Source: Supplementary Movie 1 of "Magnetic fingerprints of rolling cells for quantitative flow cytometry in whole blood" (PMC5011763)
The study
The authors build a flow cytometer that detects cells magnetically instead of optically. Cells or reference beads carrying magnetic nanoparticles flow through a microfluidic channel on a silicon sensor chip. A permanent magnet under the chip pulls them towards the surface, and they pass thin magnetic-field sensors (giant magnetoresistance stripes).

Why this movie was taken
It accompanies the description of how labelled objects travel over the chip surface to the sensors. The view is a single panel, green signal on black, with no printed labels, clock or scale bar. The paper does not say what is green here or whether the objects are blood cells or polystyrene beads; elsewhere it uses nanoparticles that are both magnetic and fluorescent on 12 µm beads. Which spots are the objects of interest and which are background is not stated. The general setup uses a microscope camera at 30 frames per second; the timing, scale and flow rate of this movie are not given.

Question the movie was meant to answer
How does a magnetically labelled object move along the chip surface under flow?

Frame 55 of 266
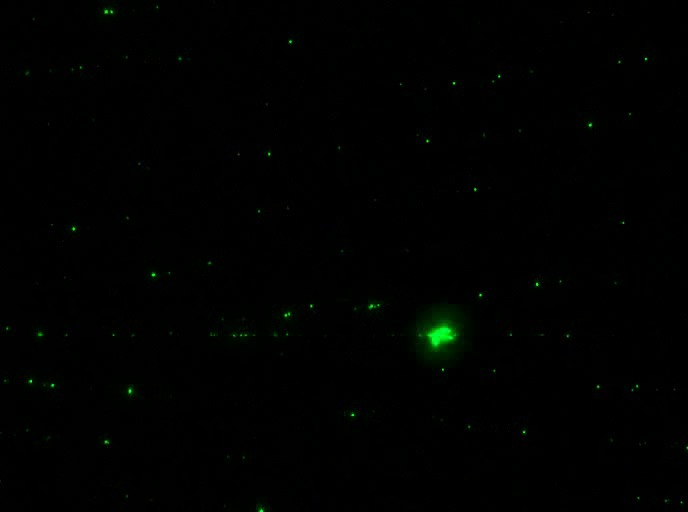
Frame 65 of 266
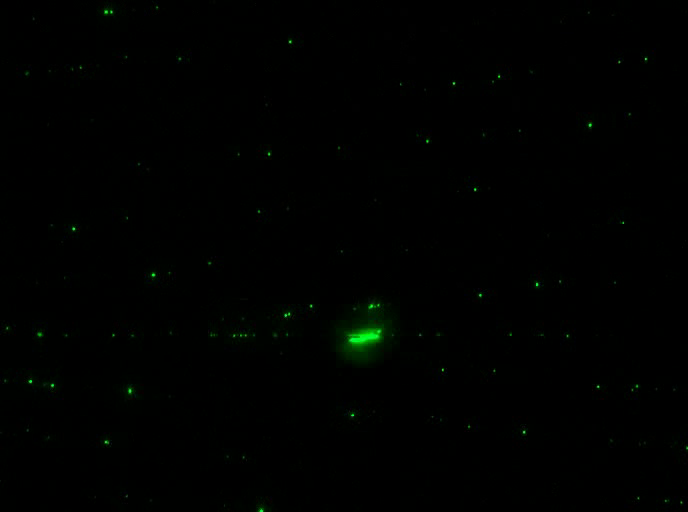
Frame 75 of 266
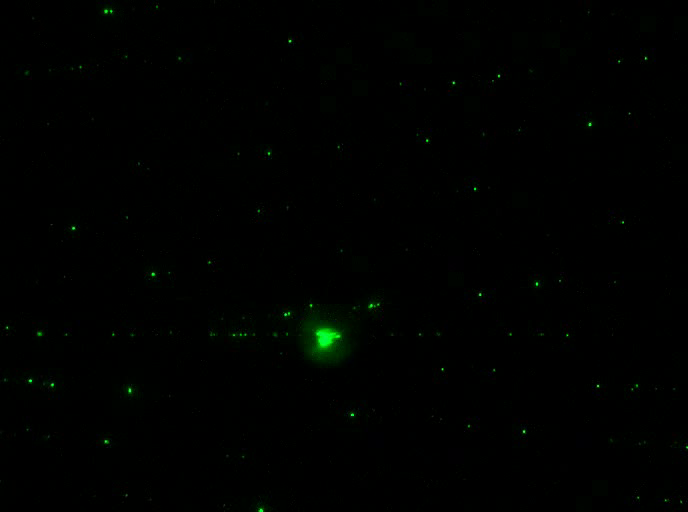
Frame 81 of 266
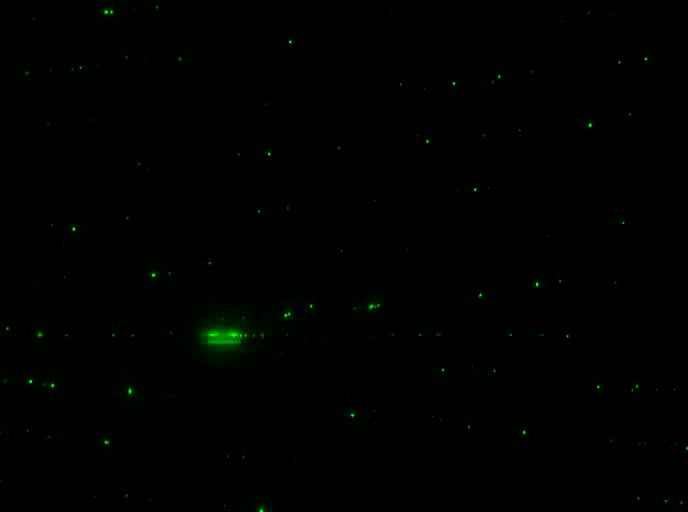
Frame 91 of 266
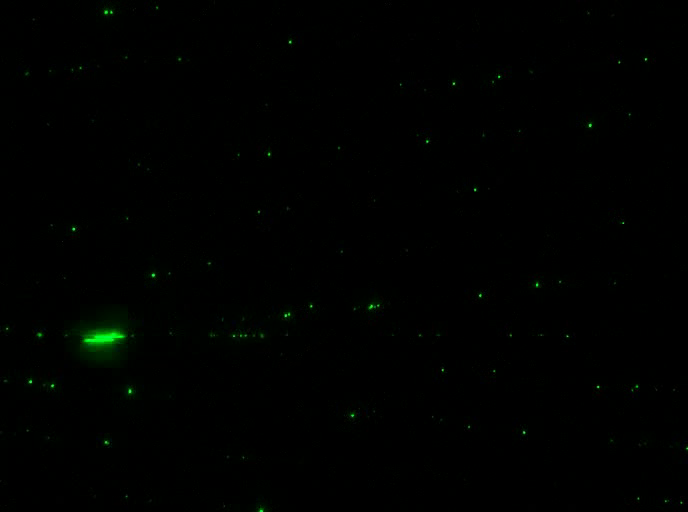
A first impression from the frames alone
Rotation may not speed up with translation: possible onset of slip on the fast stretch. Seen: the first object's advance per distinct camera view rises by about half at the dense stretch, yet its faces change at a similar rate per view. A bar, then a wedge, then a dim mottled face appears on the slow stretch (frames 65-76), and a similar run appears on the fast stretch (frames 91-106). The second object keeps a rough extended-compact alternation per view although its advance grows by about a quarter. Established: without slip, rotation per view must grow in proportion to advance. Inference: the objects may shift from nearly pure rolling to rolling with slip, so poorer grip would explain both the higher speed and why displaced row particles are seen only here. Against it: a spot at frame 88 is as sharp as a stuck emitter, which suggests an almost still contact side, and coarse sampling could hide extra turns. The notes treat speed and rotation separately and do not make this comparison.

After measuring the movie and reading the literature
Object speeds up; slip is not shown
Both labelled objects in the movie speed up at the same place, probably where their magnetic guide strip ends, and the one object that can be tested gives no support for the idea that it then starts to slip, although too few views exist to rule slip out.

The first reader proposed that a labelled object begins to slip where it speeds up, because its faces seem to change at the same rate per view although each advance is longer. The file cannot settle this: each object has 16-17 views and no scale.

The speed-up is real. Both objects accelerate at the same place, object 1 from 38.7 to 65, 60, 60 and 52 px per view, object 2 from 37.5 to 41-50 px. Movie 2, in bright field, suggests why: objects follow a central strip that tapers to a tip before the sensor, and 14 of 14 complete tracks are faster past that tip, with an overshoot that then declines. That the main movie's dense stretch is this tip, and that lost magnetic attraction is the cause, are inferences.

The equal rate of face change is not confirmed in object 1. Dim faces return every two or three views before the jump; afterwards the order is dim, dim, bright, bright, dim. Brightness follows distance (R2 0.78, p 0.03) better than view number (0.39), and unchanged rolling fits better than constant spin (0.44). Image similarity agrees, with rotation per distance after the jump 0.99 of that before. Simulated constant-spin spheres never gave so strong a preference for rolling in 75 runs of either test. The contact-side spot stays about 4 px wide.

Several measurements weaken this. The brightness preference disappears if view 81 is left out. A first analysis with total flux was not significant, and the successful version was chosen afterwards. The two measures give different repeat lengths, 66.6 and 39.2 px, so whole turns cannot be counted. Some strongly slipping solutions fit the brightness. The simulation recovers constant spin poorly when the repeat length is near the slow step. Object 2 gives no answer: its image fit peaks at 1.30, 0.52 and 0.69. Saturation and blur affect many views.

The paper states rolling but does not measure rotation, slip or the jump (Figures 1-5). Rotation of spheres from periodic fluorescence is published (PMC4968475), as is loss of traction seen from rotation (PMC5349612).

I conclude that the premise of the slip proposal is not confirmed in the one object that can be tested. Continued rolling is somewhat more likely than slip, at about 55%, and the speed-up is most likely an ordinary result of leaving the guide.

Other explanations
1. Slip with spin constant per view (first reader; about 12%). For: free near-wall spheres slip (Tissot data quoted in PMC4968475, a check: 7.07 um/s and 0.78 rad/s, 12 um cell; I compute r times omega over v as 0.66); brightness ceases to disfavour it without view 81. Against: R2 0.44 versus 0.78, r 0.28 versus 0.63; changed cadence.
2. Partial slip (q between 0.65 and 1), or strong slip hidden by aliasing (about 20%). For: q of 0.38-0.46 lie within 0.1 R2 in brightness; object 2 image recurrence has peaks at q 0.52 and 0.69. Against: object 1 image recurrence q 0.95-1.01; narrow contact-side spot.
3. No measurable rotation change: motion blur and saturation make the fast views look different (about 13%). For: smeared views 81 and 91 carry much of the result, and 8 of 16 object-1 views have at least 15 saturated pixels. Against: views 86 and 40 on the two stretches match at 0.98.
4. Slip of equal degree on both stretches: compatible with explanation 2 and untestable without body diameter.
For the speed-up, separately: dropped frames or a flow pulse (about 5%); against, same x in both objects and 14 of 14 tracks in Movie 2.

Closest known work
PMC4968475 (opened, passages; nearest): measured translation and rotation of microspheres in a microchannel from periodic visible fluorescence, and compared them with theory. Same: rotation from fluorescence periodicity, beside translation. Differs: no magnet, no change of surface.
PMC5349612 (opened, passages): rotation tracking of rolling HL-60 cells, and loss of traction recognised by v much larger than r times omega. Differs: selectin adhesion, dark field.
PMC5011763 (opened): source; assumes rolling and does not measure it.
PMC10993404, PMC13186866, PMC4725760: openings only, rolling friction and microwheels.
Left as new: only the unreported jump and partial decay of speed at the strip tip; no paper on it appeared in 7 searches, which do not cover the group's work outside PubMed Central.

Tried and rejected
Total flux with raw positions: not significant for distance (p 0.24) or view number (p 0.29). I then smoothed slow-stretch positions and used the brightest pixels; this choice came after the null result, so p 0.03 is exploratory and uncorrected. Two-harmonic flux fits for object 1: p 0.54 and 0.35; object 2 also null. Slow-slow image pairs alone fix no period (best r 0.27). Gaussian spot fits inside the body were dominated by body glow; row profiles replaced them. Bright spots to the right of the body that coincide with row emitters were not used. The earlier draft counted five hand-read Movie 2 tracks; replaced by 14 automatic ones, of which a few may be mislinked where objects crowd (for example the 65 px step).

